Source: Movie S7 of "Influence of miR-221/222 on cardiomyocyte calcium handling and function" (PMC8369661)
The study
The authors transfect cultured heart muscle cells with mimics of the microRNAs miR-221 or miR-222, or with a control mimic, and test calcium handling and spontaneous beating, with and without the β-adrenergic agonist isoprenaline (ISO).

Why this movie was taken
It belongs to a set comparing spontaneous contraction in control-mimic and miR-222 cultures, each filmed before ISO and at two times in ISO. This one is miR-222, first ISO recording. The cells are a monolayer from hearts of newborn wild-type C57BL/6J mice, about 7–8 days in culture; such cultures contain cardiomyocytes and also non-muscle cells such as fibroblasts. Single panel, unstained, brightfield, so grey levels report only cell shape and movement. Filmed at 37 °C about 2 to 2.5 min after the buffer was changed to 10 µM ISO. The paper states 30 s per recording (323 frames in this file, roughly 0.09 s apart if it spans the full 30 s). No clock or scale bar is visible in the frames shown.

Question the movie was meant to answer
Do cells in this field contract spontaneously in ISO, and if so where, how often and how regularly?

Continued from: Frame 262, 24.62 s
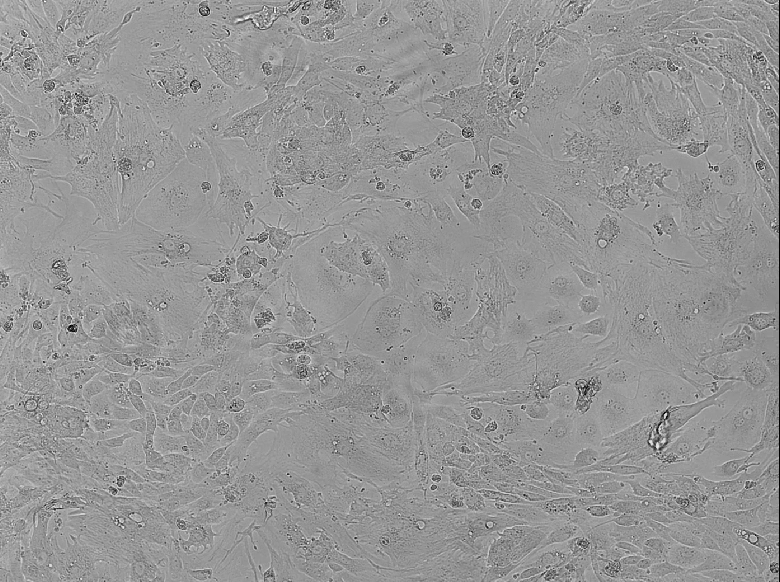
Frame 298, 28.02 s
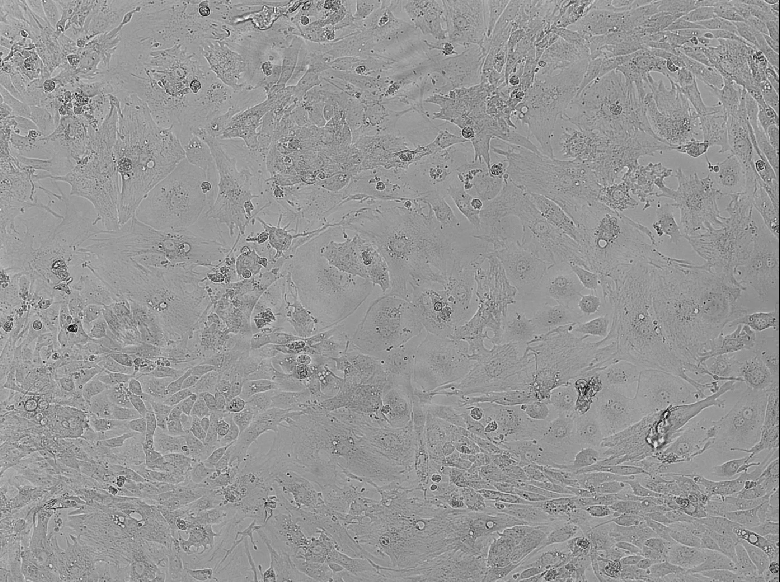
The coupled myocytes beat at about 25.47, 26.32, 26.79 and 27.64 s. The edge group beats six times, at roughly 24.90, 25.38, 26.23, 26.70, 27.45 and 28.02 s. Its first beat draws only a weak twitch from the vacuole-bearing cell and none from the tapered cell. The following gap, from 25.47 to 26.32 s, has a different cause: the edge group itself waits about 0.85 s. At 28.02 s it is contracted again while the tapered cell is still relaxed.

Irregularity in this culture therefore has at least two sources, uneven firing at the leading site and intermittent conduction away from it. A beat count taken at one cell would mix the two, and the count would also depend on which cell was chosen. The star-shaped cell contracts about once a second, without a fixed relation to the others.

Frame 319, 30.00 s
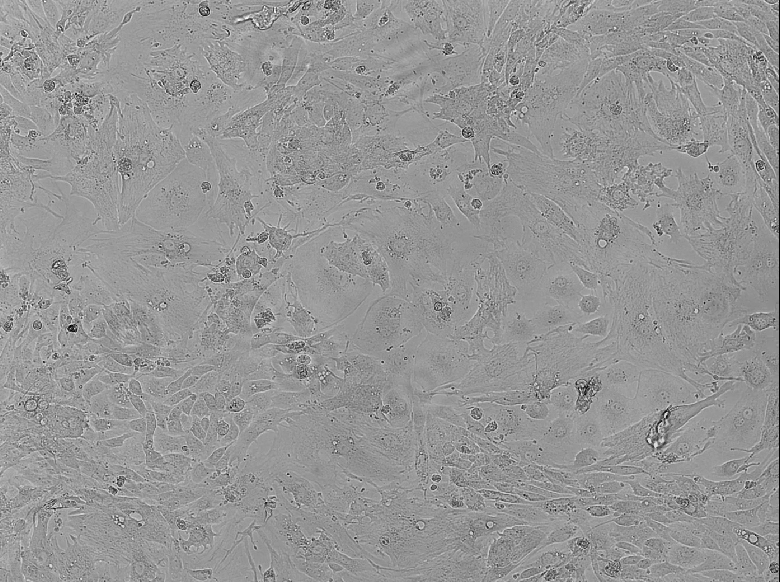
The coupled myocytes close the recording with a steadier run, the tapered cell beating at about 28.21, 28.77, 29.34 and 29.91 s, every 0.57 s. The edge group leads the first three by about 0.2 s. It then beats twice, at 29.62 and about 30.0 s; the final shared beat peaks between the two, so its origin is unclear. The vacuole-bearing cell joins each beat, the star-shaped cell beats three times out of step, and the polygonal patch stays still.

For this field, two to three minutes into ISO, the answer is therefore that cells contract spontaneously at many sites, about 1.5 times a second at the tapered cell and somewhat faster at the edge group, with an irregular rhythm. A microRNA works by lowering protein output from its target mRNAs, usually over hours to days, so any miR-222 effect would already be built into these cells and would not unfold during the recording. Whether miR-222 limits this response needs the control-mimic cultures.

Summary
This mixed newborn mouse heart culture beats spontaneously in ISO throughout the 30 s. Calcium entry triggers release from the sarcoplasmic reticulum, sarcomeres shorten, and SERCA and Na/Ca exchange then clear the calcium; here each twitch is over in about two frames. The movements are small, at most a few per cent of a cell's length, but they recur at fixed places. A granular group at the edge of the field usually shortens first (56 beats). A vacuole-bearing cell beside the polygonal patch follows, then the tapered cell under the refractile body (46 beats), along with many scattered broad or narrow cells. The tapered cell lags the edge group by about 0.1 to 0.3 s, which suggests excitation conducted along an indirect path through gap junctions. About ten edge-group beats do not reach the tapered cell, giving gaps of about 0.85 to 1.8 s (for example 4.34–5.38 s and 20.00–21.79 s). A star-shaped cell fires independently: rapidly between about 4 and 13 s, not at all from 13.3 to 21.5 s, then about once a second. The polygonal patch and the thinnest spread cells stay still, apart from faint tugging in places.

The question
The movie answers it. Cells contract at many sites in ISO. The tapered cell beats about 1.5 times a second, with a usual interval of 0.57 s; the edge group beats about 1.8 times a second. The rhythm is irregular, from uneven firing at the leading site and from beats that fail to spread. In the recording of the same field before ISO, the tapered cell beat about once a second with twitches about 0.2 s wide at half height, against about 0.12 s here. ISO is therefore accompanied by faster and shorter beats, as raised cAMP and PKA activity would produce; the displacement of the refractile body was not larger, although the frame rate could clip the peak of a short twitch. Voltage, calcium and cell identity are not recorded, and some cells may be moved passively. The movie alone cannot show what miR-222 contributes; that needs control-mimic fields analysed in the same way.

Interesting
1. Excitation fails intermittently between the edge group and the rest of the network. A weak junction through sparse gap junctions or non-muscle cells could cause this, and a reduced L-type calcium current, as miR-222 causes in HL-1 cells (PMC7058603), could worsen it. Confidence is high in the dropped beats, low in the cause. Voltage imaging with connexin-43 staining, in miR-222 and control cultures, would test this.

2. The star-shaped cell runs on its own clock, with a rapid run of shrinking twitches and then eight seconds of silence. It may be uncoupled and calcium-overloaded by ISO; confidence is high in the pattern, low in the mechanism. Calcium imaging with dye transfer, and a ryanodine receptor blocker, would test it.

3. The polygonal patch stays still although a strongly beating cell lies beside it. Its cells could be an epicardial or endothelial colony; confidence is moderate that they are not contracting myocytes, low in their identity. Staining for troponin T, WT1 and CD31 would tell.

